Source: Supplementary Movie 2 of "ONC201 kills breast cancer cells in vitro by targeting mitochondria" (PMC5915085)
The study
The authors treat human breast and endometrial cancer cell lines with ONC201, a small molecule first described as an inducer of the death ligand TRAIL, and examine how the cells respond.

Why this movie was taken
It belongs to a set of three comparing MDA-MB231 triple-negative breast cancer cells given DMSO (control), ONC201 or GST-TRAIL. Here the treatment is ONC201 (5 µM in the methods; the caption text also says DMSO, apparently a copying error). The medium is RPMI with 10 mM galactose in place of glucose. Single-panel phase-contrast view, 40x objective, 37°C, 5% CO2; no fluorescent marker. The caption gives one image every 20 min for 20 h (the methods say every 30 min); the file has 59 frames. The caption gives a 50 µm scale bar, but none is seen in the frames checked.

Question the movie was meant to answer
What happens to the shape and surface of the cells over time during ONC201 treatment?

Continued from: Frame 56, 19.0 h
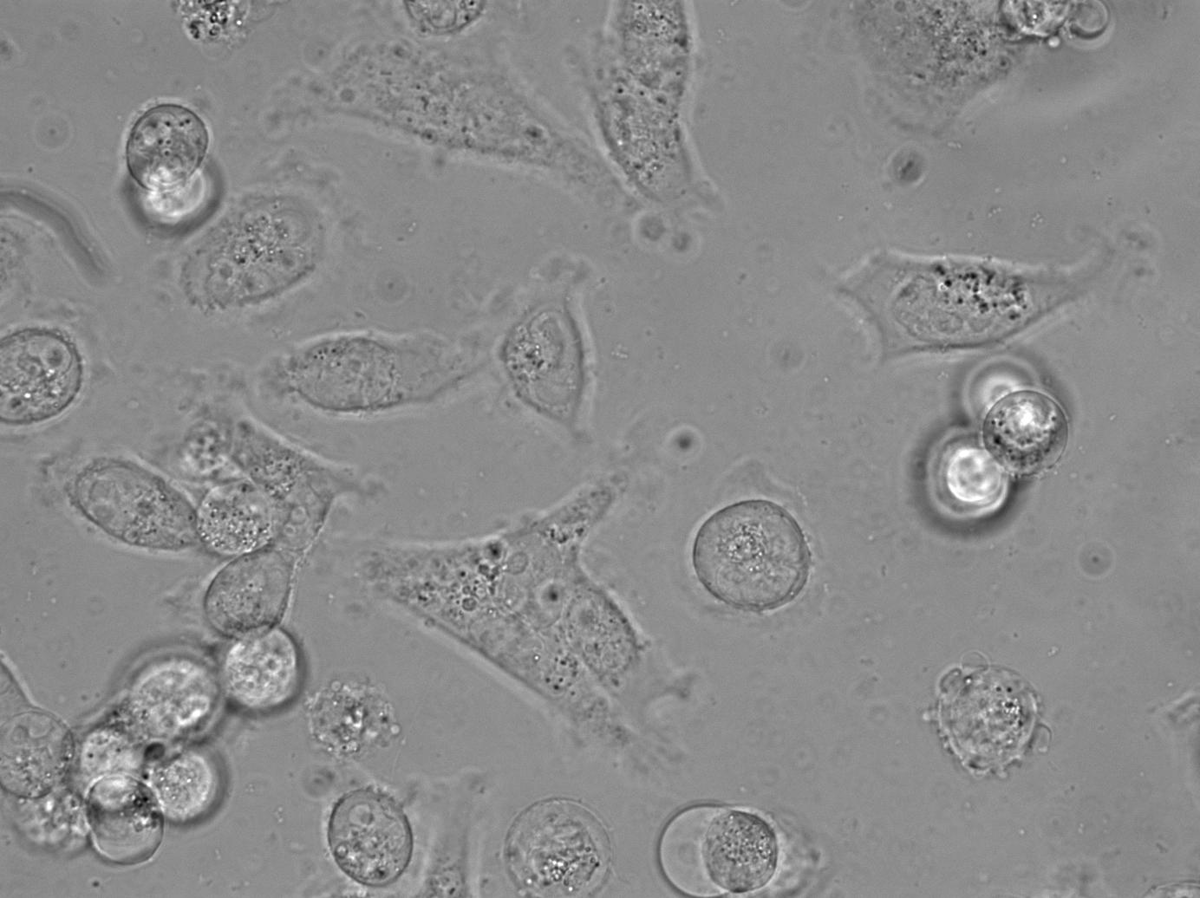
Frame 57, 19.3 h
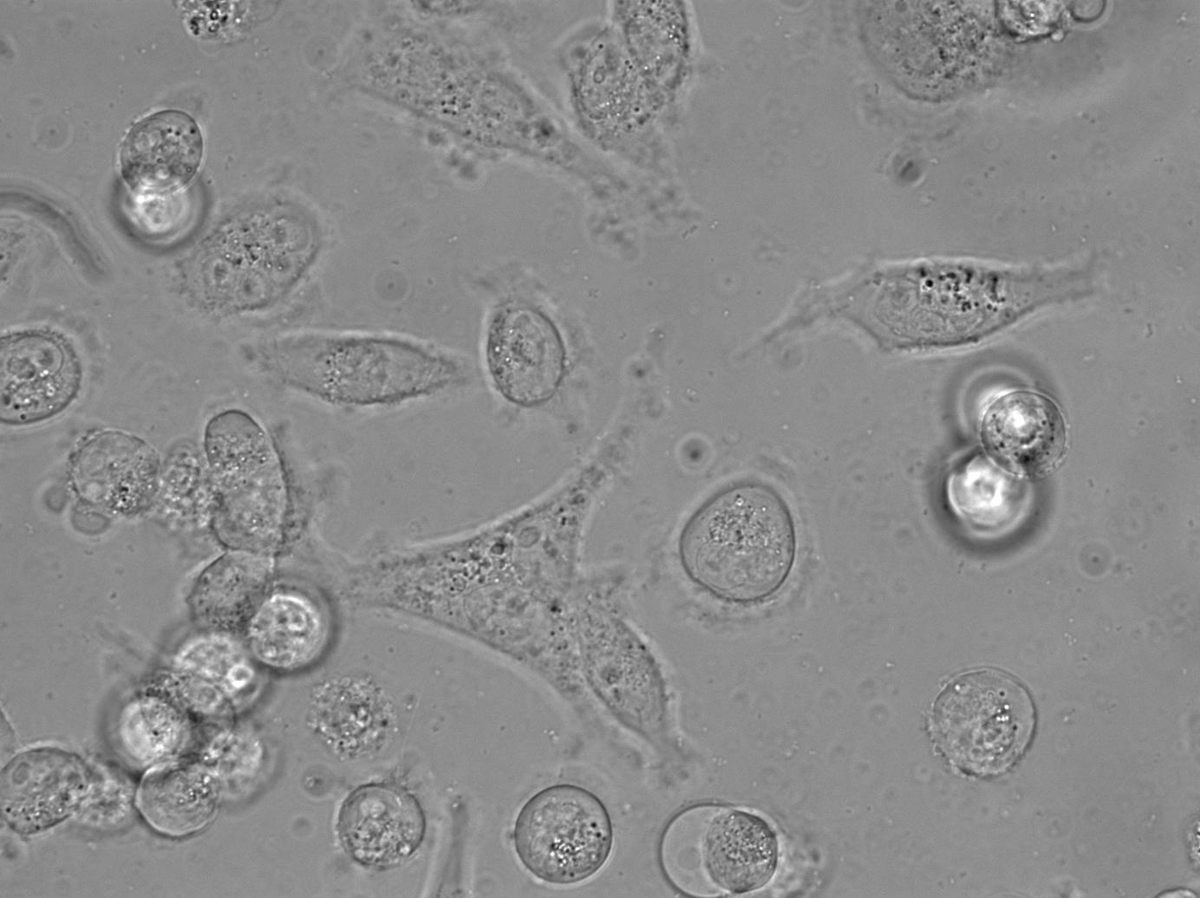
Contraction still cycles with recovery at 19.3 h, and rounding does not settle into one fate. In the left-hand group, the thin, pointed cell draws into a smooth, elongated oval, while the neighbouring oval becomes a sphere with two pale blebs, where membrane has probably detached from the cortex. The slender central cell pulls its taut spindle back into an oval, breaking contact with its mid-left neighbour, and the daughters near the top shorten.

The formerly triangular cell has cleared its thin-walled blebs and is a nearly smooth sphere with a pale rim. Either its cortex pulled the blebs back, which needs ATP, or they merged into a continuous space beneath a loosened membrane, as in cells that later collapsed. The rounded cell left of the lower-edge balloon loses its clear rim and becomes a smooth sphere. The granule-bearing migrant at upper right extends a long tapered process and the broad lower-centre cell a long arm, work that needs ATP. The granular body beside the clump stays ragged, and the lower-edge balloon persists, consistent with lasting injury. Apoptosis and energy stress remain unseparated without death or ATP markers.

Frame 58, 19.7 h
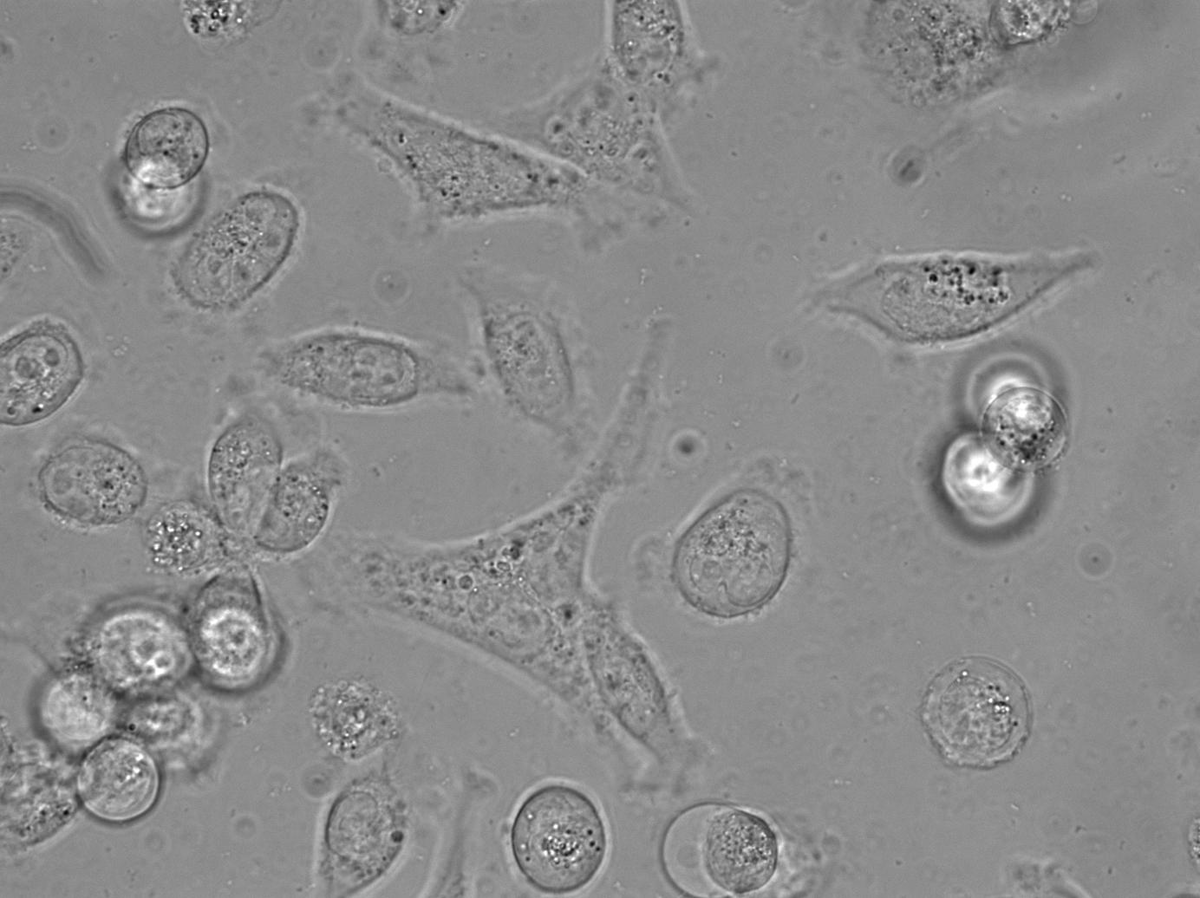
Several rounded cells rebuild adhesions at 19.7 h, so contraction is still reversible near the end of the movie. In the left-hand group, the sphere loses its two pale blebs and widens into an oval, probably because actin re-formed beneath the membrane and myosin pulled it back. The slender central cell flattens again with broad, thin margins, and the round cell below the ragged granular one respreads into a tapered body. The lower daughter near the top also widens. These cells must still have ATP.

The left-hand elongated oval gives way to two cells side by side. It was probably two overlapping cells separating; division is possible, but no clear mitotic sphere came first.

The upper-left flat cell contracts into a smooth oval, and the granule-bearing migrant shortens its long process. The clump's spheres shift again, fitting weak attachment. The lower-edge balloon, ragged granular body and refractile right-hand pair show no recovery, so probable lasting injury coexists with shape cycling.

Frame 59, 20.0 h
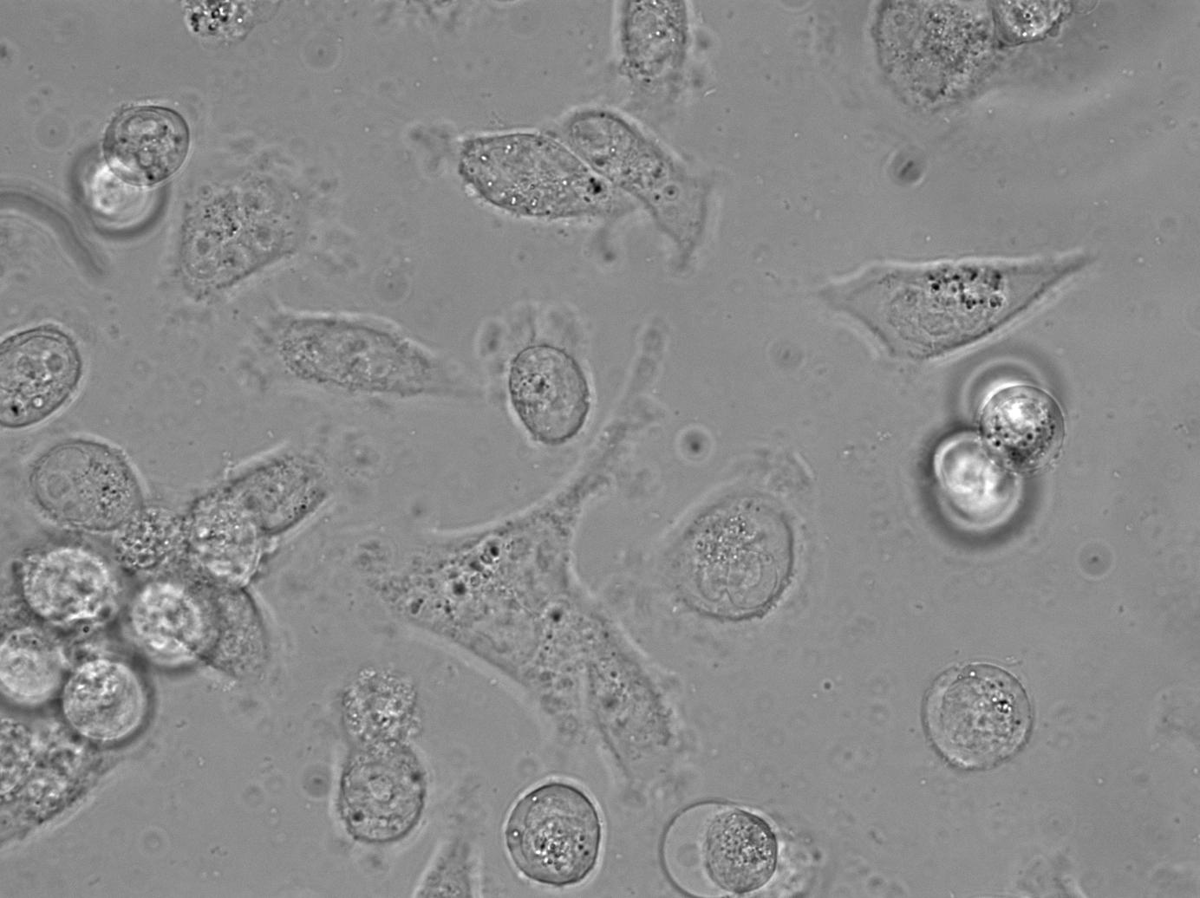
Cells still switch between contraction and spreading within one 20 min interval, so the surviving cells end up in mixed shapes rather than sharing one fate. The central cell, flat with broad margins at 19.7 h, collapses into a small oval and leaves pale lobes and strands where its margin was. Myosin probably pulled the body in faster than adhesions released, leaving retraction fibres or blebs. Near the top, the broad, thin upper-centre cell and the daughter touching it both shorten into ovals side by side, and the tapered lower-left cell rounds against the ragged granular one.

The upper-left smooth oval does the reverse, becoming an angular, thin cell with its nucleus exposed. The mid-left cell flattens, and the oval beside the broad lower-centre cell thins and widens its skirt. Those cells must still supply ATP for actin assembly and adhesion.

The clump's spheres shift together, still weakly attached. The lower-edge balloon and right-hand refractile pair show no recovery, consistent with lasting injury, though whether it is apoptotic or energetic remains unresolved.

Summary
These MDA-MB231 cells keep their shape by balancing actin-driven spreading and integrin adhesion against myosin contraction. This work costs ATP, which in galactose should come largely from mitochondria. At 0.0 h most cells were flat, ruffled and attached. Through about 10 h they crawled, and several rounded, divided and respread, so energy supply had not failed. The isolated right-hand cell rounded from 9.3 h, blebbed by 13.1 h without dividing, and then shrank. From 13 to 15.5 h more interphase cells narrowed, rounded and blebbed. By 15.9 h some carried large, organelle-poor balloons or clear rims, probably membrane separated from its cortex and filled with fluid, and by 17.6 and 18.6 h two such cells had collapsed into granular remains. The decline was uneven: divisions finished near 16.6 and 17.2 h, and from 17 to 20 h many cells alternated between contracting and respreading. At 20.0 h spread cells, smooth ovals, refractile spheres, granular remains and one persistent balloon coexisted. Several cells are probably dying, but the mode of death is unresolved.

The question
In this movie, many cells change from flat and ruffled (0.0 h) through narrower, elongated forms (10.7 h) to compact ovals or spheres (17.2 h), though many stay or become spread again. Some bleb all over (13.1–15.5 h, 18.6 h), and a few form large, smooth balloons (15.9–20.0 h). Rounding is often reversible and blebbing sometimes is, whereas the lower-edge balloon, the right-hand refractile pair and the granular remains do not recover. This probably does not show ONC201's effect, because the match of movie to treatment is likely wrong. In one companion movie nearly every cell blebs from about 7.6 h, all are rounded or ballooned by about 12 h, and they then stop moving and end as balloons or granular remains; that is the ballooning the caption attributes to ONC201. The other companion shows blebbing from its first frame, as TRAIL would cause. By elimination, the present movie is most likely the DMSO control. Read that way, the control also loses some cells to late blebbing and ballooning, perhaps from galactose, crowding or imaging stress, and the drug makes this fate earlier and nearly universal. Other work cites a non-apoptotic death from disrupted mitochondria after long ONC201 exposure of breast cancer cells (PMC7584235), but phase contrast alone cannot separate apoptosis from energy failure.

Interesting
1. Blebbing is not a one-way path. The formerly triangular cell blebbed at 15.5, 16.6 and 18.3 h but smoothed at 15.9, 17.2 and 19.3 h, and put out a skirt at 17.6 h. Its cortex may cross a failure threshold and repair repeatedly, although its last smooth stage has a pale rim and may not be repair. I am confident of the cycling, not the cause. Test with actin, ATP and caspase reporters, plus ROCK inhibition.

2. Detached membrane has two fates. The lower-edge balloon persisted from 15.9 to 20.0 h, whereas the isolated round cell beside the clump lost its smooth outline between 18.3 and 18.6 h and stayed a granular body, as the left-hand lobed cell had done by 17.6 h. Persistent balloons may still be sealed, while collapsed ones have probably burst. The shapes are clear; membrane integrity is unknown. Test with propidium iodide, labelled actin and ezrin, and osmotic challenge.

3. The same blebs-to-balloon-to-granular path appears here in a minority of cells after about 14 h and in nearly all cells of the probable ONC201 movie by about 12 h. Galactose-grown cells may sit near an energy limit that ONC201 pushes them across. The shared shapes and the difference in timing are clear; the explanation is a guess. Test with labelled DMSO and ONC201 wells in glucose and galactose at several light doses, single-cell ATP imaging, and ClpP knockout.

